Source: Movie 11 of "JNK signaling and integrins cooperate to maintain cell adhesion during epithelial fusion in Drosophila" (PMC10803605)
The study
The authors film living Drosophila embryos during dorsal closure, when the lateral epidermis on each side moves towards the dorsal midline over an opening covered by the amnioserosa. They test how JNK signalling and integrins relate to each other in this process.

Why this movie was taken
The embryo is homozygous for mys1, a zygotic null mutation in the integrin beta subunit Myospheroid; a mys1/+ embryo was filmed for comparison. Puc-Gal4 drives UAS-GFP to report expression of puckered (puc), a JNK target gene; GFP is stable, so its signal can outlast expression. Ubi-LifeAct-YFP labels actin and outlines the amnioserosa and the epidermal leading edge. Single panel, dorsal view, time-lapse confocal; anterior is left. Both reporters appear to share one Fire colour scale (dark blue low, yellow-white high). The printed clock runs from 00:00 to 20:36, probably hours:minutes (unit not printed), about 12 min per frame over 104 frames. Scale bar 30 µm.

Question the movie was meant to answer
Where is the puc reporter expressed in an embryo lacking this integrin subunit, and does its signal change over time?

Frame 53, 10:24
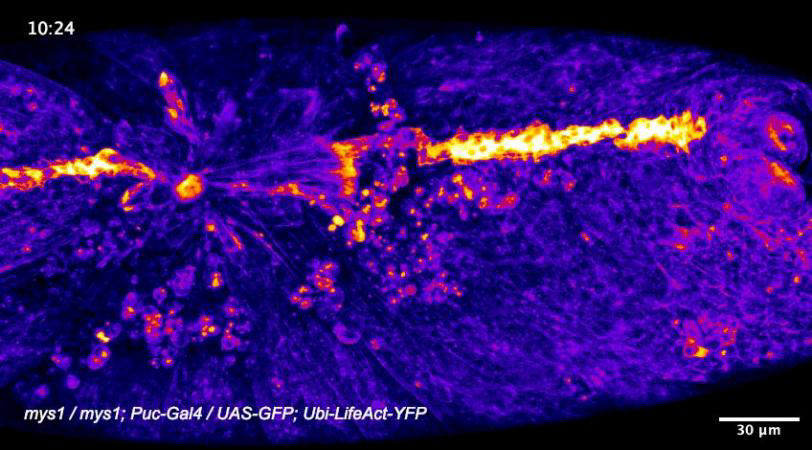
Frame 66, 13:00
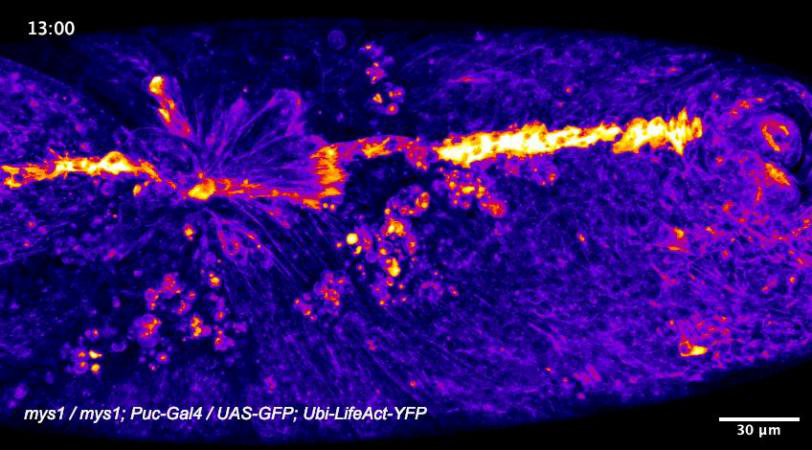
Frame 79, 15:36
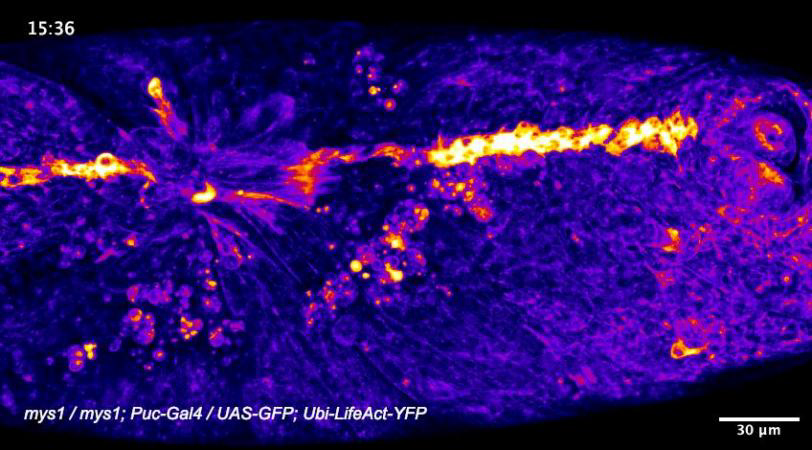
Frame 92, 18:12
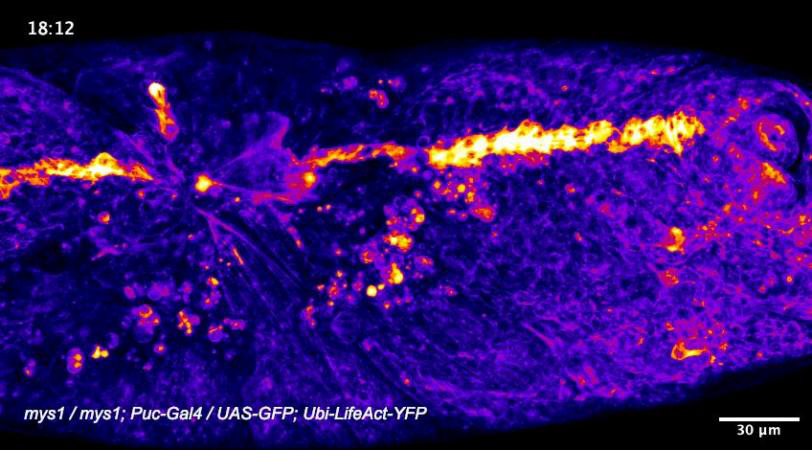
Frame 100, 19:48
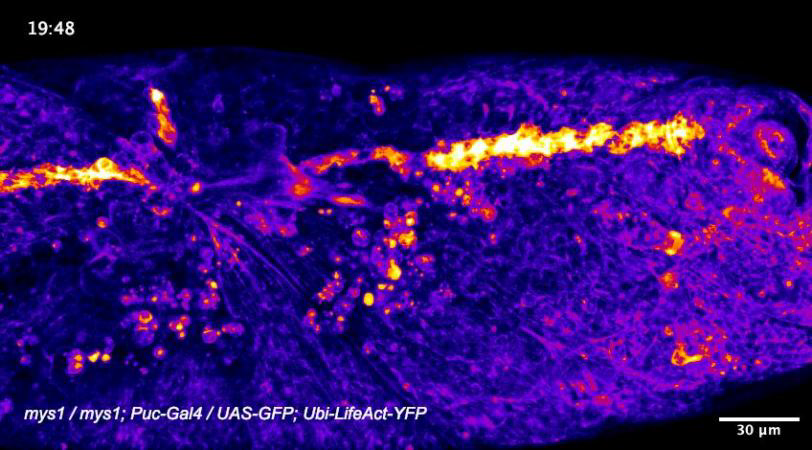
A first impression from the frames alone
Persistent bright foci and a strengthening mesh appear in intact tissue remote from the tear. Seen: a few compact foci in the posterior lateral tissue become conspicuous by about 10:24 to 12:48. They are hinted at from about 06:48. They stay in nearly the same places to 20:36, and at least one takes on a tailed or triangular shape. The surrounding diffuse mesh of fibres and outlines also strengthens late on. The notes follow the wound and seams and record no such domain. Inference: one option is body-wall muscle that has detached and condensed, since detached, rounded muscle is the classic phenotype that gave myospheroid its name, and ubiquitous LifeAct should label it. Other options are sensory or tracheal structures, local puc-driven GFP, or a shift in focal plane. If these are muscles, the movie also records a second integrin failure, and late tissue movements could partly reflect muscle detachment.

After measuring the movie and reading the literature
Three bright spots form far from wound
In one fly embryo lacking an integrin, three compact bright bodies slowly form in unbroken skin near the tail, far from the tear, but with both labels in one colour they cannot be identified as collapsed muscle rather than cells switching on the puc reporter.

The test that would decide this finding cannot be run: both labels share one colour, and there is no depth or muscle marker. What follows is three bodies, on one flank, in one embryo.

The observation is real. Three compact bright bodies form in unbroken skin of the posterior flank, roughly 36-75 um from the fused midline, in one dorsoventral column. On an approximate scale recovered from the colours, the lowest rises from 107 to 218 and then levels off, the upper from 84 to 211 after a small dip, and the middle from 54 to 152. A regular dot nearby stays at 106-147, so gain, focus and bleaching do not explain this. Two sites are visible by frames 22-28, much earlier than the reader thought. The upper one compacts from a patch with parallel edges; the lowest becomes a ring with a stalk.

The mesh also strengthens late, but only back to about its starting level, and hardly at all in mid-lateral tissue. It also rises in the one integrin-null embryo carrying only the actin label, so it is most likely actin.

The foci were not found again: 0 of 2 testable movies. In the heterozygous control, copies of the upper and lowest foci pasted in at random were recovered 36 of 36 times each, so their absence is informative; the middle one was recovered only 10 of 35 times. In the actin-only mutant (Movie 5) the test works on one flank and fails completely on the other, brighter one. That movie also has fainter late posterior patches.

What are they? Late puc-driven GFP in a few posterior cells is slightly favoured (about 35%), because puc elements drive GFP late in spiracles, trachea, peripheral nervous system and patchy epidermis. Its absence in the control counts against ordinary expression. Detached muscle (about 27%) fits the early patches and the mutant, but attachments repeat in every segment and no fibre is seen to let go. Puc elements also label muscle, including remnants in other dorsal-open mutants, so these ideas overlap. An actin aggregate (about 22%) has a precedent in the paper's Supplementary Figure 3.

The source paper prints two of the foci in Supplementary Figure 4B without comment; Figures 1 and 4 do not show them. What remains new is narrow: three unidentified foci growing in one mutant embryo. If they are GFP, the legend's statement that puc is restricted to the leading edge would not cover this embryo late on. Several embryos with separable GFP and a muscle marker would settle it.

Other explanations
1) Detached, condensing body-wall muscle (reader's idea), about 27%. For: the upper site starts as a patch with parallel edges and compacts, the tailed site borders a striped patch; the paper lists somatic muscle detachment in mys; absence from mys1/+ fits; puc region PG3 drives GFP in all body-wall muscles and in muscle remnants of dorsal-open hep embryos, so muscle could carry BOTH reporters. Against: one column, although attachments repeat in every segment in Movie 6; none in the testable flank of mys1 Movie 5; no fibre was seen to release an end. 2) Ectopic LifeAct aggregate or dying-cell material, about 22%. For: Supp. Fig. S3 shows a compact bright LifeAct mass in a mys1 embryo without puc-GFP, and its legend reports ectopic LifeAct bundles; Movie 5 has fainter late posterior patches on both flanks (p98 141 to 246 and 131 to 197), and its lower flank could hide equals. Against: the foci stay put and enlarge rather than fragment. 3) Normal sensory, gut or tracheal structure entering the projection as the flank rotates, about 12%. For: a loop-shaped outline ends at the upper site in frames 21-28. Against: a nearby dot stays stable while foci brighten. 4) Focus, gain, bleaching or display artefact, about 4%; against it, the stable dot and fixed positions.

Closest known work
Nearest: PMC8623796 (passages opened). Same: late-embryo puc-linked GFP away from the leading edge, in trachea, spiracles, peripheral tissue, body-wall muscles, and muscle remnants of dorsal-open hep embryos. Left as new: only that three such foci, unidentified, grow in one posterior column of one mys1 embryo. PMC10803605 (source, opened): ectopic LifeAct bundles in mys1, not followed over time. PMC6127725 (passages opened): integrin loss alters live myotube tips; contractions start at stage 17; no condensed bodies in the passages read. PMC4230843 (passages opened): talin mutants with dorsal closure failure and stage-17 muscle detachment, fixed and stained. Other hits were seen as abstracts only.

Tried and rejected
Gain, bleaching and drift: rejected with a stable neighbouring dot. First blob count in Movie 10 picked up the scale bar and text; corrected box gives zero. My first use of Movie 5 as a clean negative was too strong: spike-in shows its lower flank is blind. The middle focus is detected in only about a third of spike-ins, so its absence elsewhere is weak evidence. Main movie's opposite flank with the seam excluded gives 1, 1 and 0 blobs at frames 60, 80 and 102, at about x 680, y 114, close to the seam's end, not a persistent focus. Downsampling Movie 11 to the control's pixel size keeps 2, 2 and 3 of 3 foci, so coarser pixels do not explain their absence there. Fire inversion is approximate (mean colour residual about 11).

